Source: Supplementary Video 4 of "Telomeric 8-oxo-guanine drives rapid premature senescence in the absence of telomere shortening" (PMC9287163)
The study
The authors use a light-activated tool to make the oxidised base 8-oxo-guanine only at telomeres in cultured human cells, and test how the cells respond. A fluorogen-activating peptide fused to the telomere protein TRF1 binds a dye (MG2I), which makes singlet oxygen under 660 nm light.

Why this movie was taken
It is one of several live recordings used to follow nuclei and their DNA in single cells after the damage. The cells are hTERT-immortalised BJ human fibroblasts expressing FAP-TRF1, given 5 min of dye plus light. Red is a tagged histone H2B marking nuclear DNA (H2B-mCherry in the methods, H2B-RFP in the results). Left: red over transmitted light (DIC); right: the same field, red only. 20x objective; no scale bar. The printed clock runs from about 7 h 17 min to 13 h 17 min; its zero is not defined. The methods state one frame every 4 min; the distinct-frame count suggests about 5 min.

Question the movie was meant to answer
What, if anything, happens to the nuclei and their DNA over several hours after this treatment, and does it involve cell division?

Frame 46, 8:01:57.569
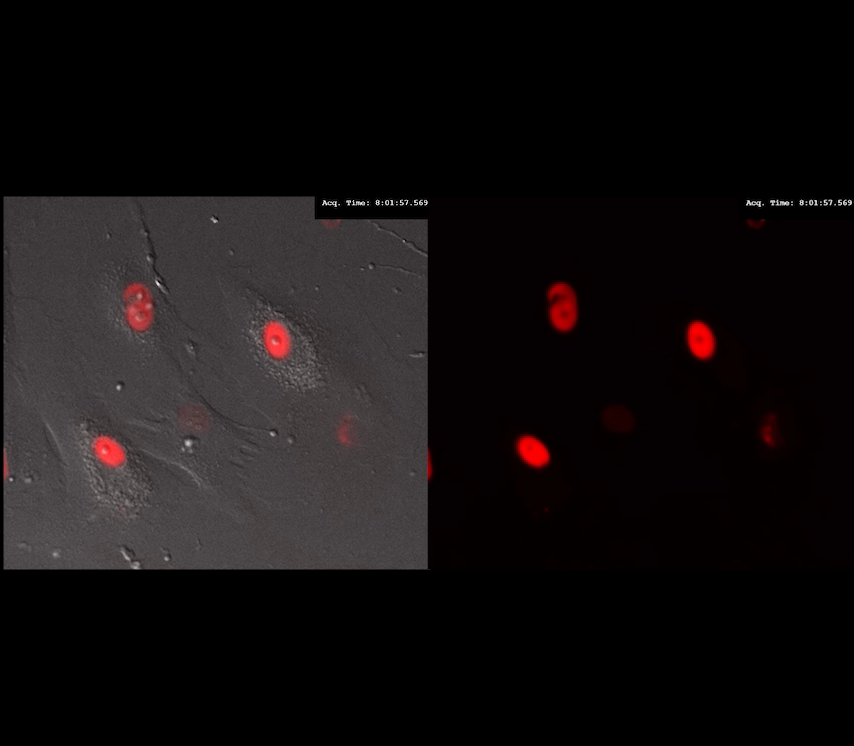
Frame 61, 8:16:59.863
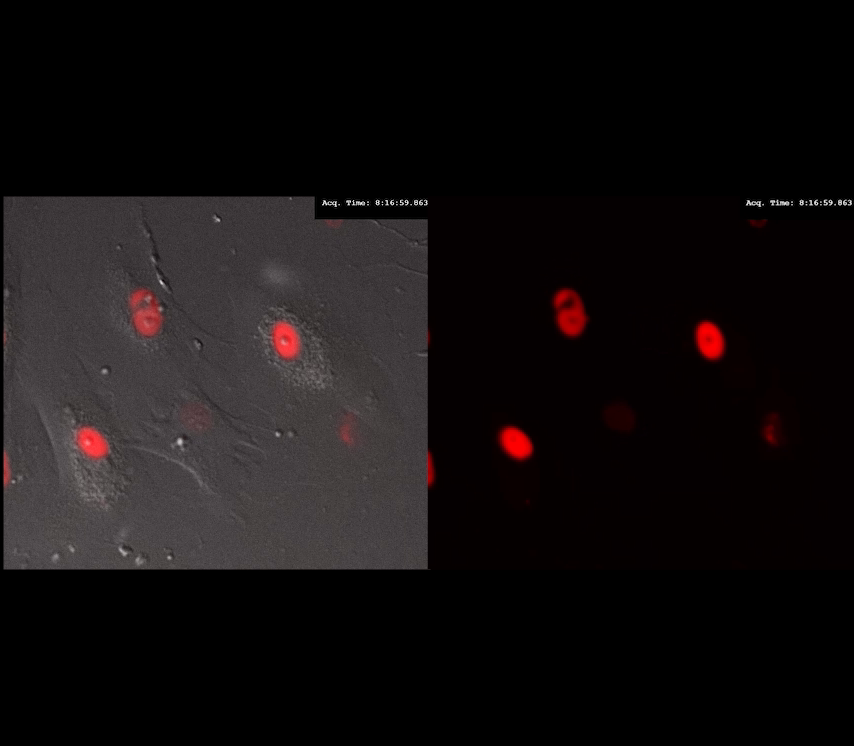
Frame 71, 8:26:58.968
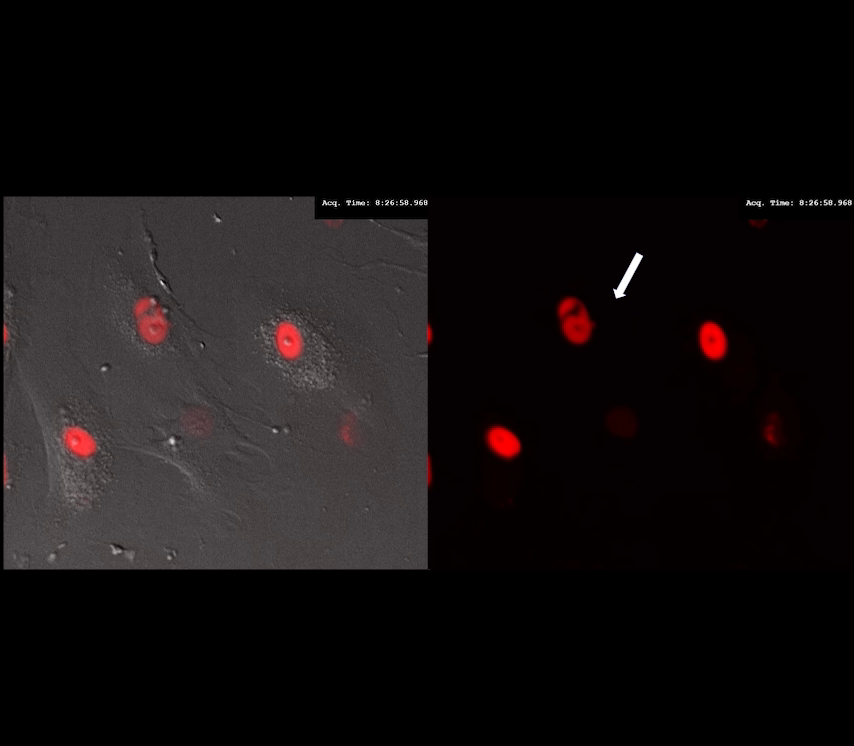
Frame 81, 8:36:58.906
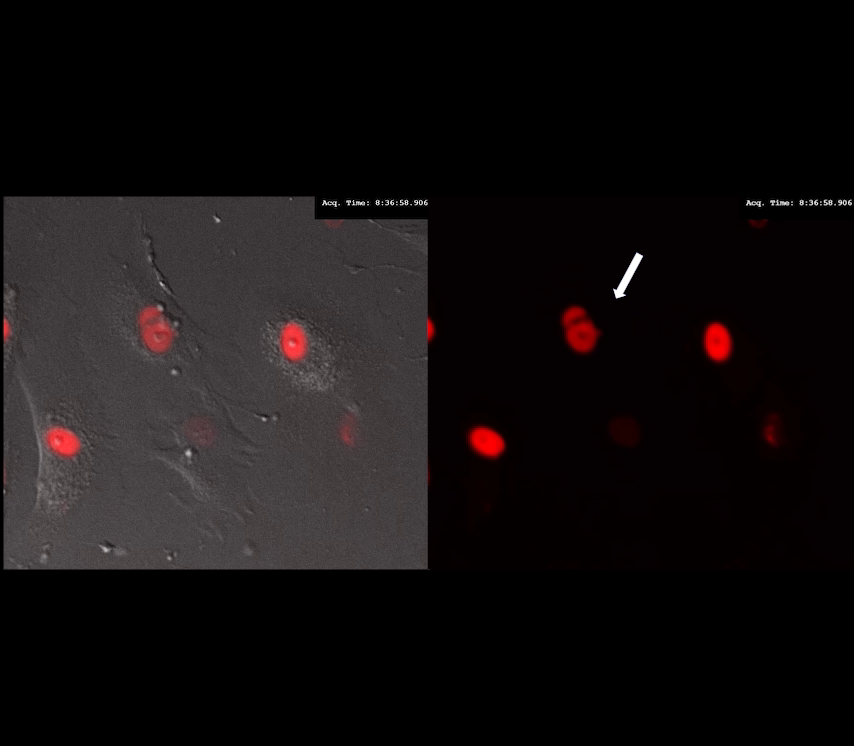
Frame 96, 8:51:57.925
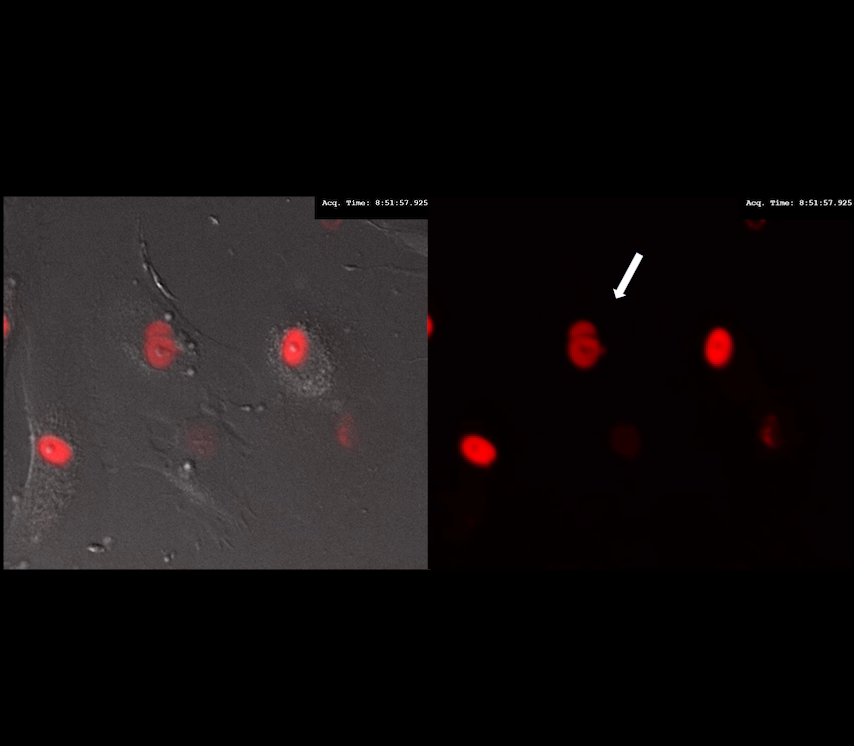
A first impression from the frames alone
Chromatin bud appears beside the place where transiting material leaves the nucleus. Seen: a dim bud appears by about 8:07 on the side opposite the cleft mouth; one granule is at that margin by about 8:12 and the other by 8:22-8:27. The bud then keeps its site and lengthens. Established: chromatin can herniate where the lamina is thin or broken. Inference: squeezing past an obstacle may have weakened the envelope locally, giving a mitosis-free route to a protrusion that needs mechanical strain, with telomere damage at most predisposing. The bud is seen slightly before a granule is clearly at the edge, so order and cause are not settled.

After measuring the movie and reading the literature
Nuclear bud appears as granules cross the nucleus
In one non-dividing human fibroblast, a small DNA-containing bud appeared on the nucleus while two bright granules were crossing it, but it came before the granules left and about a third of a nuclear width from where the nearer one left, so whether the crossing caused it is untested.

The cause cannot be tested with these movies: none is untreated, none marks the nuclear envelope, and the claim rests on one nucleus.

That nucleus, in a fibroblast that is not dividing, is crossed by two bright granules and in the same hour puts out a chromatin bud. The bud is real. H2B just outside the right margin jumps between 8:02 and 8:07, is faint until 8:27, then strengthens and lasts to the end. It is visible in the authors' stills of this nucleus.

The granules are real too. They enter from the lower left, open a deep cleft in the chromatin and cross to the upper right. But the link the first reader drew is loose. When the bud appears, the nearer granule is still inside the outline, about 12 px away on a nucleus 36 px wide, and it leaves 26-32 degrees from the bud. Only the granular cytoplasm that follows passes close, 40 minutes after onset. A tear at the exit is therefore unlikely. General strain that finds a weaker flank fits somewhat better; that flank was dimmer than the opposite side, though the nearby nucleolus may explain this. A debris-laden fibre had lain at the same place half an hour earlier, and ordinary senescence-type blebbing by coincidence is almost as likely.

The bud lies level with the nucleolus. From about 8:27-8:37 the round nucleolus becomes pointed, and by 9:47 to 12:57 a thread runs from it into the bud, with little H2B along it. This is judged by eye; the automatic measure was too noisy to confirm it. It may be nucleolar material or an envelope fold.

Of three other movies, none repeats the sequence clearly. In movie 3 a rounded body passes over the nucleus just before the first arrowed spikes, but that nucleus was already lobed, and the second arrowed event has no matching body. In movie 1 a body sits near a daughter nucleus for about 35 frames before a bud appears towards it, without crossing. Movie 2 shows neither crossing nor bud. In the main movie, granules later piled at another margin without a new bud.

The paper reports the bud as interphase blebbing and shows it in red only; the passages read mention neither granules nor nucleolus. The nearest paper opened shows buds pulled out by cytoplasmic blebs; an abstract reports nuclei bypassing obstacles without rupture. What is left as new is a timing coincidence and a possible nucleolar thread, each in one nucleus.

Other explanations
1. Senescence-type blebbing after telomere damage, with granules coincidental (about 0.35). For: the authors' reading; lower lamin B1 after treatment (ED Fig. 3c,d); 1 of 1 crossing events proves nothing. Against: that lamin loss is at 4 days, while this bud is at about 8 h on an undefined clock; the timing with the crossing. Untested.
2. Contact with the debris-bearing fibre along the right margin (about 0.12). Relative to the nucleolus, the fibre at 7:17-7:37 was at about (-4 to +1, +15 to +17) and the bud later at about (0,+17): a better positional match than the granules. Against: the fibre left the margin about 25 min before onset, and the anchor moves as the nucleus deforms.
3. Local weakening at the granule exit, the first reader's reading (about 0.1). Measured against: bud precedes exit and is 26-32 deg away. For: same half of the nucleus, opposite the cleft mouth; the trailing cytoplasm leaves beside the bud.
4. Artefact of focus, compression or bloom (under 0.03). Against: the bud persists to the end, is in both panels and in the published stills.
For the thread: an envelope fold reaching the nucleolus, instead of drawn-out nucleolar material, is not excluded.

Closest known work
Nearest opened: PMC3206950 (opened in passages): live interphase nuclear budding through a lamin break, coupled to cytoplasmic blebbing that pulls chromatin out, in cancer cells. Same: mitosis-free bud with a mechanical driver. Left as new: only the timing with bodies crossing a fibroblast nucleus, and the nucleolar thread, each in 1 nucleus.
PMC9287163 (source, opened in passages): the same bud, called interphase blebbing; no granules or nucleolus in the passages read.
PMC8928808 (opened in passages): high curvature dilutes lamin B and favours rupture, usually at poles. Same kind of cause; here the bud is on a flank and no lamin was imaged.
Abstracts only: PMC9376816, nuclei bypass slender obstacles with deep local invaginations and no rupture, which goes against obstacles being sufficient. PMC11574006, nucleoli deform with chromatin in confined migration. PMC10120019, lipid droplets deform nuclei. PMC8774169, blebs and tubes in radiation-induced senescence. PMC13761373, blebs form within 12 h after mitosis. PMC9107791, yeast nucleus engulfs cytoplasm at the nucleolar envelope.

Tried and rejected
First crops fell in the black letterbox. Mask-minus-opening bud area missed the bud between 8:12 and 8:22, so ring intensity was used. Background phase correlation was unstable, so positions are nucleus-centred. Automatic nucleolar shape was noisy, including in the control nucleus. The brightest-body tracker in movie 3 jumps between objects and its ring peak is the existing upper lobe until about frame 148; the first event there rests on the montage. A movie 2 script failed when the nucleus left the field. The 100 um bar in Fig. 2i would make this nucleus about 60 um long, doubtful for a fibroblast, so sizes are in pixels. Dropped on review: counting movie 1 as a repeat.

